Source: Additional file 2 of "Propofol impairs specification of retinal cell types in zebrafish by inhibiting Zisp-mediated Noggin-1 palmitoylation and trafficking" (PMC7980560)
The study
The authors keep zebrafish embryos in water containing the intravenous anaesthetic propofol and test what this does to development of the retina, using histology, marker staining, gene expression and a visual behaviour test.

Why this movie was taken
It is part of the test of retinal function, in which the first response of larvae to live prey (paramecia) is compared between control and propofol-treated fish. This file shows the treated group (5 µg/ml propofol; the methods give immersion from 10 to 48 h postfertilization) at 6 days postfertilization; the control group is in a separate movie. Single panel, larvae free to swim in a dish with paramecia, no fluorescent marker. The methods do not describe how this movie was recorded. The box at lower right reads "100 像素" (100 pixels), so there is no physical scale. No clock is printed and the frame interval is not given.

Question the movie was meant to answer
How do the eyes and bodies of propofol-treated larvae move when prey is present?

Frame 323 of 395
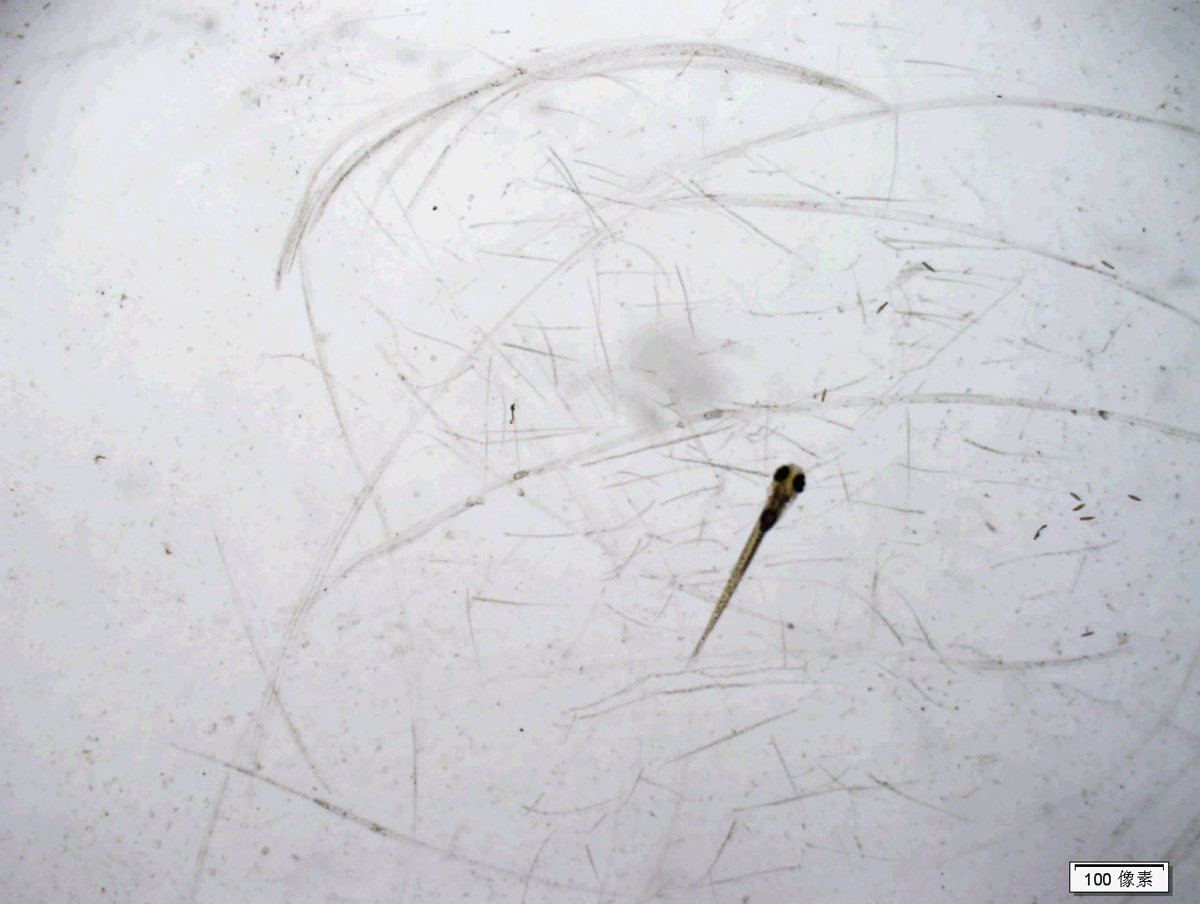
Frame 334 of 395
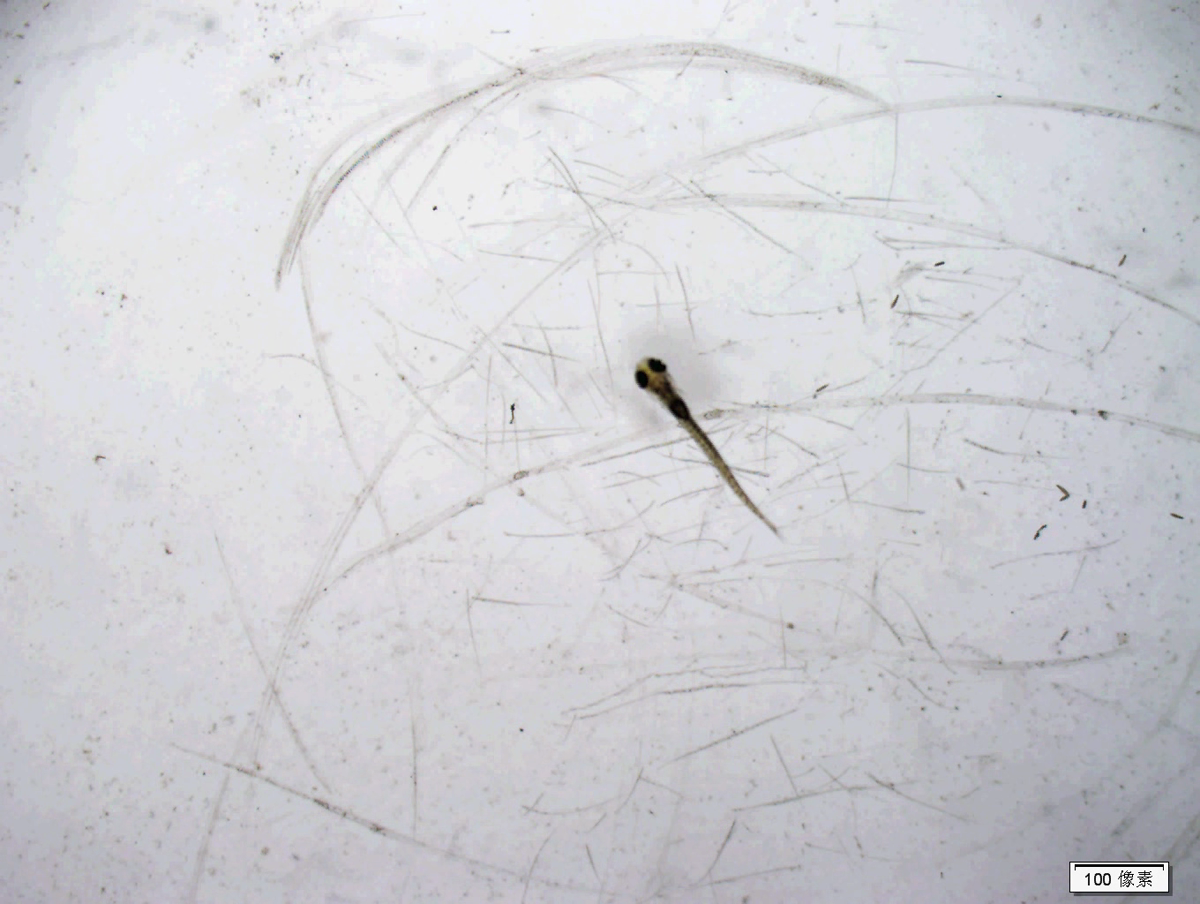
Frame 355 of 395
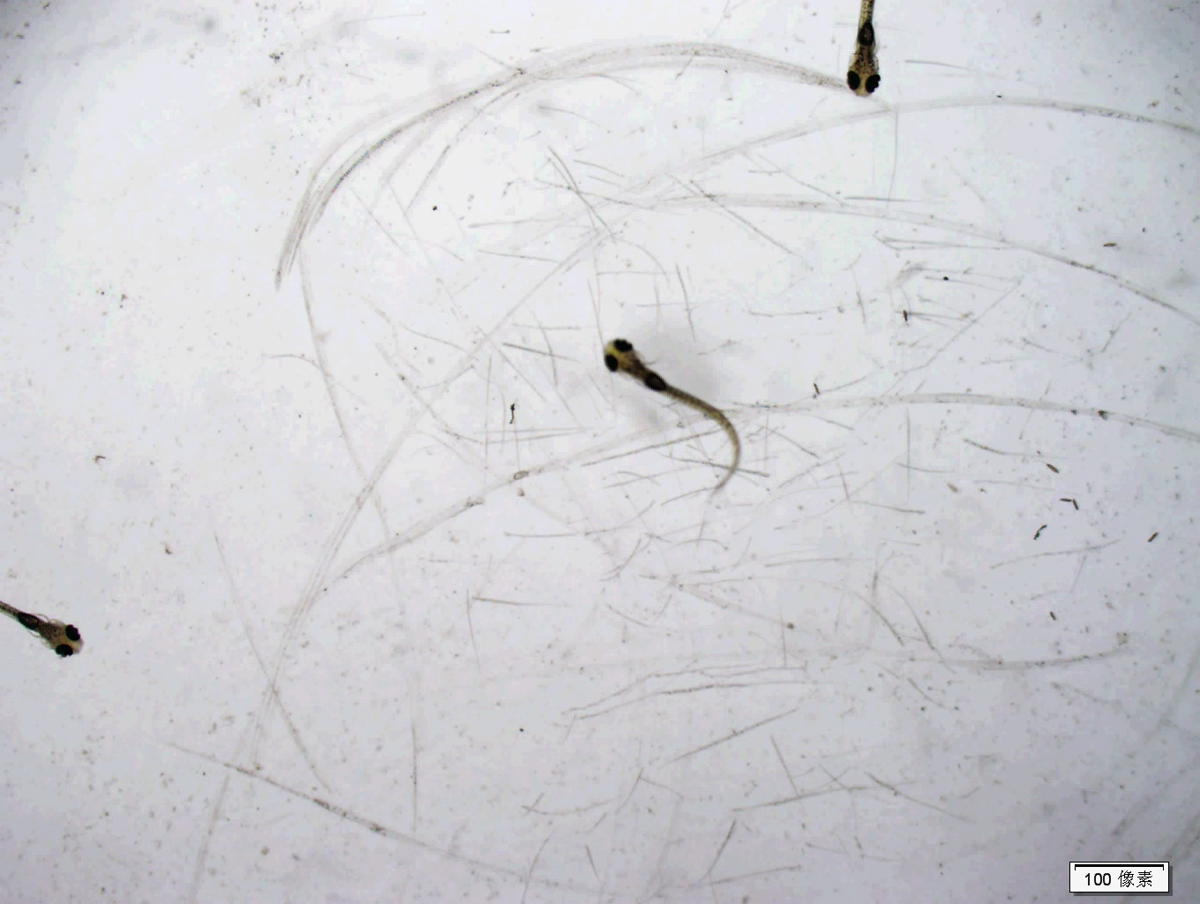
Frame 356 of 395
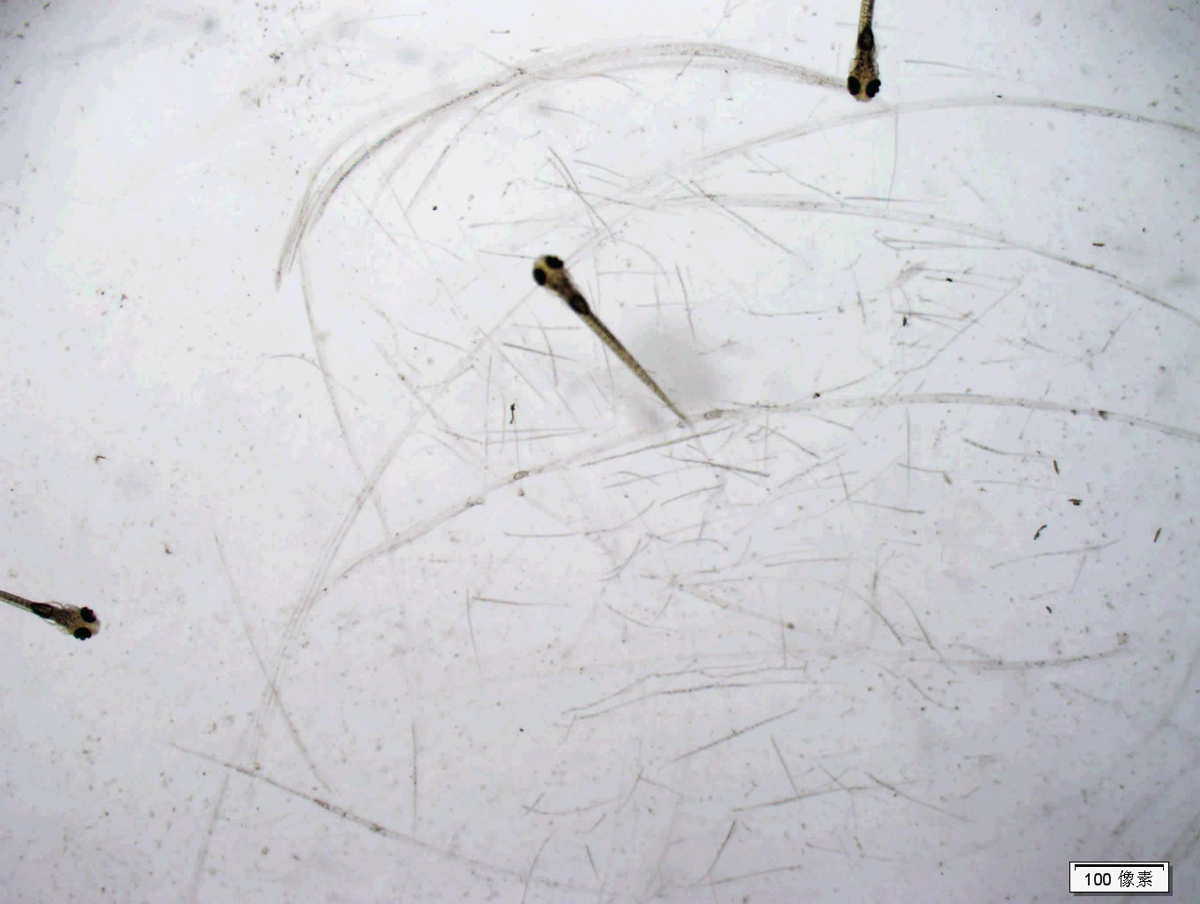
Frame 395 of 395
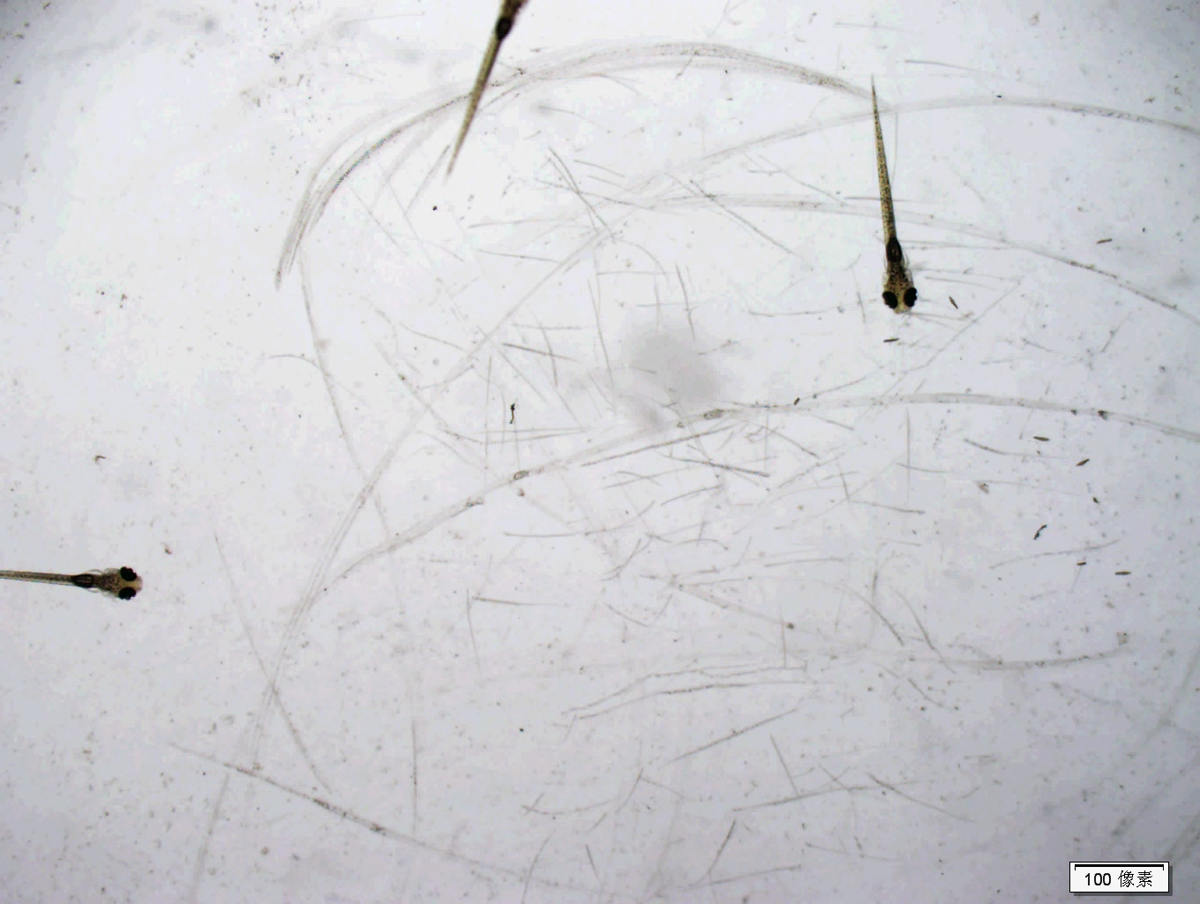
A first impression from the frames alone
A propofol-treated larva performs a recognisable hunt: convergence, sustained vergence, J-turn, aligned approach. Seen: eye tilt rises from about 42 to about 56-64 degrees as the first bout begins. It stays near 50, a tail-weighted bend toward one paramecium follows, and that prey ends just off the snout. Established: convergence plus a J-turn is the normal start and aiming sequence of prey capture. Inference: the retina-tectum-motor route can work after 10-48 h exposure, although the file was taken to represent a treated group tested for impaired function. Vergence slips to about 42 near the prey and no strike is seen, so a weak or abandoned hunt remains possible.

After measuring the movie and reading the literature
One propofol-treated larva turns both eyes toward prey
In the movie offered as evidence that propofol-treated fish larvae do not turn their eyes inward at prey, one larva does so once, holds it while it nears prey and then relaxes without striking; the treated larvae in this clip also lack the small eyes that the paper reports.

Tests that could not be run or came out against the claim come first. There is no film without prey, so spontaneous convergence cannot be excluded. The J-shaped tail bend proved non-specific: nine non-hunting treated readings have the same shape, and so does one in the control as its convergence ends. The final aim is 20° off the prey, and with prey on both sides a turn toward one is weak evidence of targeting.

What remains is the eye movement. Larval zebrafish begin hunts by swinging both eyes nasally and holding them there (established). The paper states that propofol-treated larvae lack this and cites this movie. In one event, in one of at least three treated larvae, vergence steps from 42° to 57-64° at frames 363-367, holds at 48-52° to 389 and falls to 40° by 393. Both eyes take part. All 13 readings meet a published hunt criterion, against one of 274 readings from the other treated fish, and that one is an isolated value at the image edge. An ordinary saccade in larva 1 leaves vergence unchanged. The larva nears prey but does not strike. I read this as a hunt begun and then abandoned or cut off, at about 80%.

Evidence on the paper's side is also present. Larva 1 sits near several paramecia for over 200 frames without converging, and the treated convergence is weaker than the control's 69°. With one event in each movie, and with the hunter possibly being larva 1 returning, no rate or drug effect can be stated.

The first reader inferred that the visual route works after exposure. Whether this fish was affected is unknown. Eyes in the treated movie measure 17.3-19.0 px against 17.6 px in the single control larva, and contrast-scaled thresholds agree. The reported shrinkage would give about 11 px. The filmed treated fish therefore lack the small-eye phenotype. The cause is untested: incomplete penetrance, recovery, selection or labelling. Retained function in a malformed retina is not shown.

The source partly contains the result. Fig. 1E, captioned as no convergence, plots many treated eye rotations of 20-45°. Additional files 3 and 7 hold no behaviour. The nearest opened work, PMC7561354, describes the same vergence-defined and aborted hunts in untreated larvae. What is new is small: a measured counterexample inside the illustrative movie, and normal eye size in its fish. It bears on how this movie is cited, not on propofol biology in general. Blind hunt counts with and without prey, scoring eye size in each fish, would decide.

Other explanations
1. Convergence not aimed at prey (spontaneous), about 12%. For: spontaneous vergence occurs without prey; prey alignment is weak and the tail bend is non-specific. Against: sustained through two bouts while distance to prey falls. Needs a no-prey film, which does not exist.
2. Turn-linked gaze shift, about 5%. Against: larva 1's saccade at 130 is conjugate, with the sum unchanged at 22-23°. For: larva 2 shows rises from 31-34° to 41-43° with turns at 156, 193 and 324, but they decay and never reach 45°.
3. Segmentation or roll artefact, about 3%. Against: both eyes move, threshold spread mostly 1-3°, visible by eye.
Compatible with a hunt, not exclusive: mislabelled or unaffected fish (normal eye size; full pigment although Methods state PTU, but the control is pigmented too). Weaker treated hunts in general: untestable with one event per group, and untreated larvae also abort hunts.

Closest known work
Nearest opened, same experiment: PMC7980560 (source). Same movie; text denies convergence, Fig. 1E plots large nasal rotations. New here: one measured, sustained, binocular convergence in the illustrative movie, and normal eye size in the filmed fish.
Nearest opened, same behaviour: PMC7561354 (passages): vergence-defined hunts, aborted hunts and spontaneous vergence in untreated larvae. PMC7618497 (passages): convergent, mini-convergent and conjugate saccades, and divergence after aborted tracking, in larvae hunting live prey. Neither concerns propofol.
PMC10228783 (opened, passages): propofol 1-5 µg/ml at 6-48 hpf; touch response present in all groups by 72 hpf; no prey test in the passages read.
PMC3650304, PMC3640207, PMC4281881: abstracts only; prey-capture swims, J-turns, prey detection.
No other paper on hunting after embryonic propofol turned up.

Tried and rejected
Came out against the first reading: J-bend as a specific sign (9 non-hunting treated readings and one control reading share it); aligned aim (20° off). Undecided: whether the hunter is larva 1 returning. Rejected: larva 4 as a second hunt (single edge reading at 356, 43° at 358). Larva 1 stays near several paramecia for over 200 frames at a median of 25.5° without converging, which agrees with the paper's claim. Frame repeats removed; no splice seen. Eye-size difference from exposure or contrast: checked with contrast-scaled thresholds, conclusion unchanged. Not possible: no-prey control, true speeds, retinal state of these fish. The scalloped eye margin of treated fish was not pursued.

